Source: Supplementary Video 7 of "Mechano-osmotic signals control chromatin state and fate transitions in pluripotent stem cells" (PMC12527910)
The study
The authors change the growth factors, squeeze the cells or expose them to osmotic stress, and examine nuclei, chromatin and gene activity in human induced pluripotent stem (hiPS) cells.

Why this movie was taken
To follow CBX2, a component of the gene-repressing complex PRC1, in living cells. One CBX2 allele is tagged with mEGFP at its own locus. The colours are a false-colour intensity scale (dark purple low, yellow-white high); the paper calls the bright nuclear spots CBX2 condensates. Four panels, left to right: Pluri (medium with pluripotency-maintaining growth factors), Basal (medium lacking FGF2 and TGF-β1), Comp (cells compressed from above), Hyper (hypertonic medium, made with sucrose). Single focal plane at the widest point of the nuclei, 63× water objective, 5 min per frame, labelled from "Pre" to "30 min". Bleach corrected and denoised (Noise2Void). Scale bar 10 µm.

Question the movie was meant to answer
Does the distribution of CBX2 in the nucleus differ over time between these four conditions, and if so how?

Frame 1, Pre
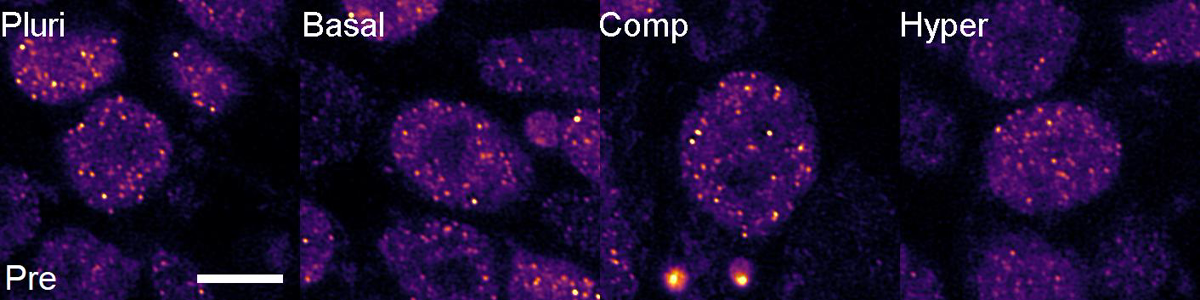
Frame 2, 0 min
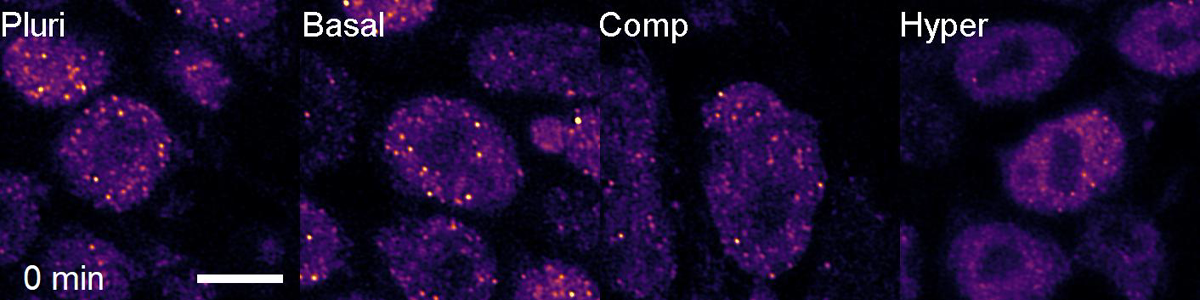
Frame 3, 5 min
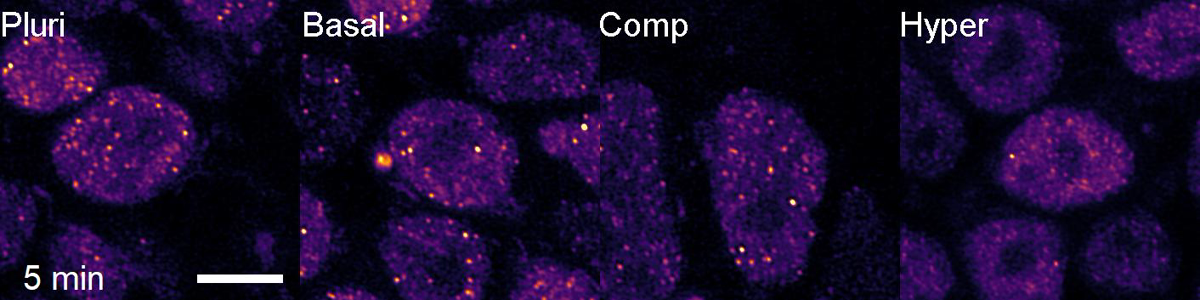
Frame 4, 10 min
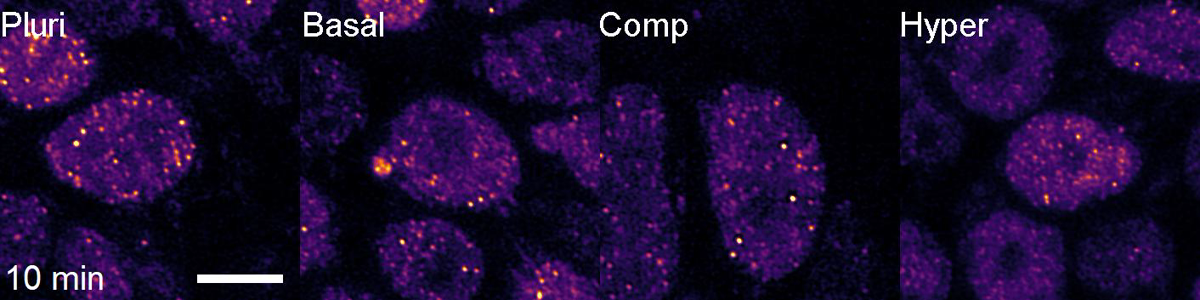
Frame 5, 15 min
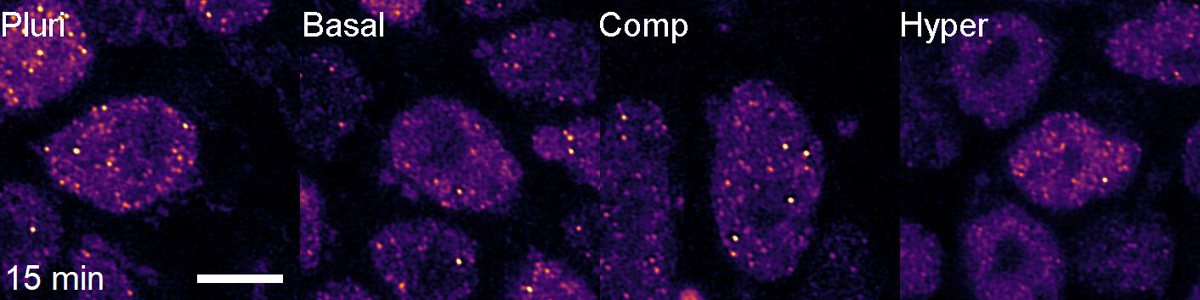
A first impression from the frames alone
Shrinking the nucleus disperses CBX2 instead of condensing it. Seen: by the first frame after sucrose all in-plane Hyper nuclei lose nearly all foci, while diffuse signal in the central nucleus rises slightly. Established: concentrating and crowding a phase-separating protein would ordinarily favour condensation, and many proteins form hyperosmotic condensates. Inference: the opposite response suggests that contacts sensitive to ionic strength dominate, or that collapsed chromatin releases CBX2 or spreads its binding sites. The dispersed signal may still be chromatin-bound, just evenly spread, which the movie cannot distinguish from a free pool.

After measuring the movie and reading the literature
Sucrose shock briefly scatters CBX2 spots, as published
When stem cells are shrunk with sucrose, the bright nuclear spots of the gene-silencing protein CBX2 fade in the first image and partly or fully return over half an hour; the paper itself reports and plots both the fading and the return.

CBX2, part of the gene-silencing complex PRC1, gathers in bright nuclear spots. The first reader saw these vanish when sucrose shrinks the cells. What the movie cannot test comes first: there is no z-stack, no DNA label and no bleaching experiment, and intensities were corrected and denoised.

The loss is there. In 4 of 4 in-plane Hyper nuclei the share of nuclear signal held in spots collapses between Pre and 0 min, for instance from 0.090 to 0.016 in the central nucleus. Panel-wide it falls from 0.086 to 0.011, while Pluri and Basal barely move, and Comp shows the smaller dip and later overshoot. Strong bright peaks fall from 1.31 to 0.29 per 1,000 pixels with no dark peaks of equal size, so these were not noise. 'Nearly all' is too strong for weak spots, which fall only from 3.97 to 1.69.

Could it be optics? Some signs point that way: edges widen, background noise falls, and nucleolar holes deepen in all four nuclei, as if the plane had shifted in flattened nuclei. But Pluri and Basal nuclei with equally deep holes keep their spots, as do later Hyper frames, and blurring the Pre nucleus does not reproduce the texture. A focal contribution is possible; it is unlikely to be the whole story.

Return is uneven. By 30 min the central nucleus exceeds its starting share, the others reach 71%, 59% and 39%. The central nucleus stays shrunken meanwhile (about 12,300 px before, 8,900-10,700 px afterwards), but it is the only one fully in frame. In separate cells nuclear volume also stays low for 30 min. This hints, by inference, that adaptation rather than sustained crowding governs the spots. Ionic strength, chromatin collapse and phosphorylation all remain untested; the rise in diffuse signal is not usable, since one neighbour dims.

None of the loss is new. The paper says hypertonic stress had the strongest effect on initial dissolution, followed by reassembly. Fig. 5d shows these very cells and plots aggregation at about 0.79 at 0 min and 0.94 at 30 min for 146 nuclei in three experiments. The nearest other papers opened report sucrose-driven separation of chromosome proteins and enhanced synthetic condensation in sorbitol, neither on CBX2. What is left is a small question of mechanism, resting here on one nucleus. The ambiguous sucrose dose (0.5 M, 'diluted 1:20' for CBX2 imaging) should be settled first.

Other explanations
1. Stress-kinase or PRC1 phosphorylation switch, about 30%. For: p38/ERK and PRC1 phosphosites differ at 5 min hypertonic (Fig. 5c). Against: correlation only; foci already gone at the frame labelled 0 min; no inhibitor test on foci found.
2. Ionic-strength-sensitive CBX2 contacts (first reader), about 25%. For: a charged disordered region of CBX2 governs PRC1 phase separation (title only, Plys 2019, cited; not opened). Against: foci return without regained area in the one measurable nucleus, unless ions are restored; ions not measured.
3. Chromatin collapse releasing CBX2 or spreading its sites, about 25%. For: sucrose separates proteins from congealed mitotic chromosomes (PMC6973338). Against: fixed, mainly mitotic data; no DNA channel here.
4. Focal-plane shift as nuclei flatten, about 15% as main cause. For: about 50% height loss (authors' reply); edges widen; nucleolar holes deepen at 0 min in 4 of 4 Hyper nuclei (hole ratio e.g. 0.68 to 0.56, 0.90 to 0.56). Against: central Pluri and Basal nuclei with equally deep holes (0.53-0.65) hold a 0.06-0.18 share in spots; later Hyper planes with holes also hold spots (top-right 20 min 0.68, share 0.085; central 30 min 0.52, share 0.126). So a plane through the nucleolus is not enough to hide foci. Needs a z-stack, not available.
5. Blur from medium change, denoising or intensity scaling, about 5% as main cause; see checks.
(1-3 share the case that the loss is real.)

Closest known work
PMC12527910 (source; opened passages and figures): nearest known; same cells, same loss and return, quantified in 146 nuclei. Nothing new remains in the observation itself.
PMC11451594 (2024 preprint, opened passages): CBX2 immunostaining, more condensation in basal medium or compression; live hypertonic dissolution not found there.
PMC6973338 (opened passages): 300 mM sucrose separates proteins from mitotic chromosomes; fixed cells, not CBX2.
PMC11574006 (opened passages): 5% sorbitol enhances synthetic FUS-N condensation, the opposite direction; not Polycomb.
PMC8497513 (opened, no match for salt or osmotic terms): Polycomb condensates.
PMC6570483 (abstract; opened, no match for osmotic or foci terms): heat shock moves CBX proteins reversibly to nucleoli.

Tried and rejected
Blur simulation (fails to reproduce 0 min). Bright-versus-dark peak noise control (loss survives). Nucleolar-depth test of focal shift (weakens but does not exclude it). Noise grain, blur versus rescale. Absolute thresholds in dim nuclei (limited by threshold). Area tracking of neighbours (rejected, cropped by frame). Diffuse rise as evidence of release (rejected, intensity-corrected, one neighbour dims). Med15 paper: no osmotic test matched. Searches for Polycomb foci under osmotic stress found no closer case.

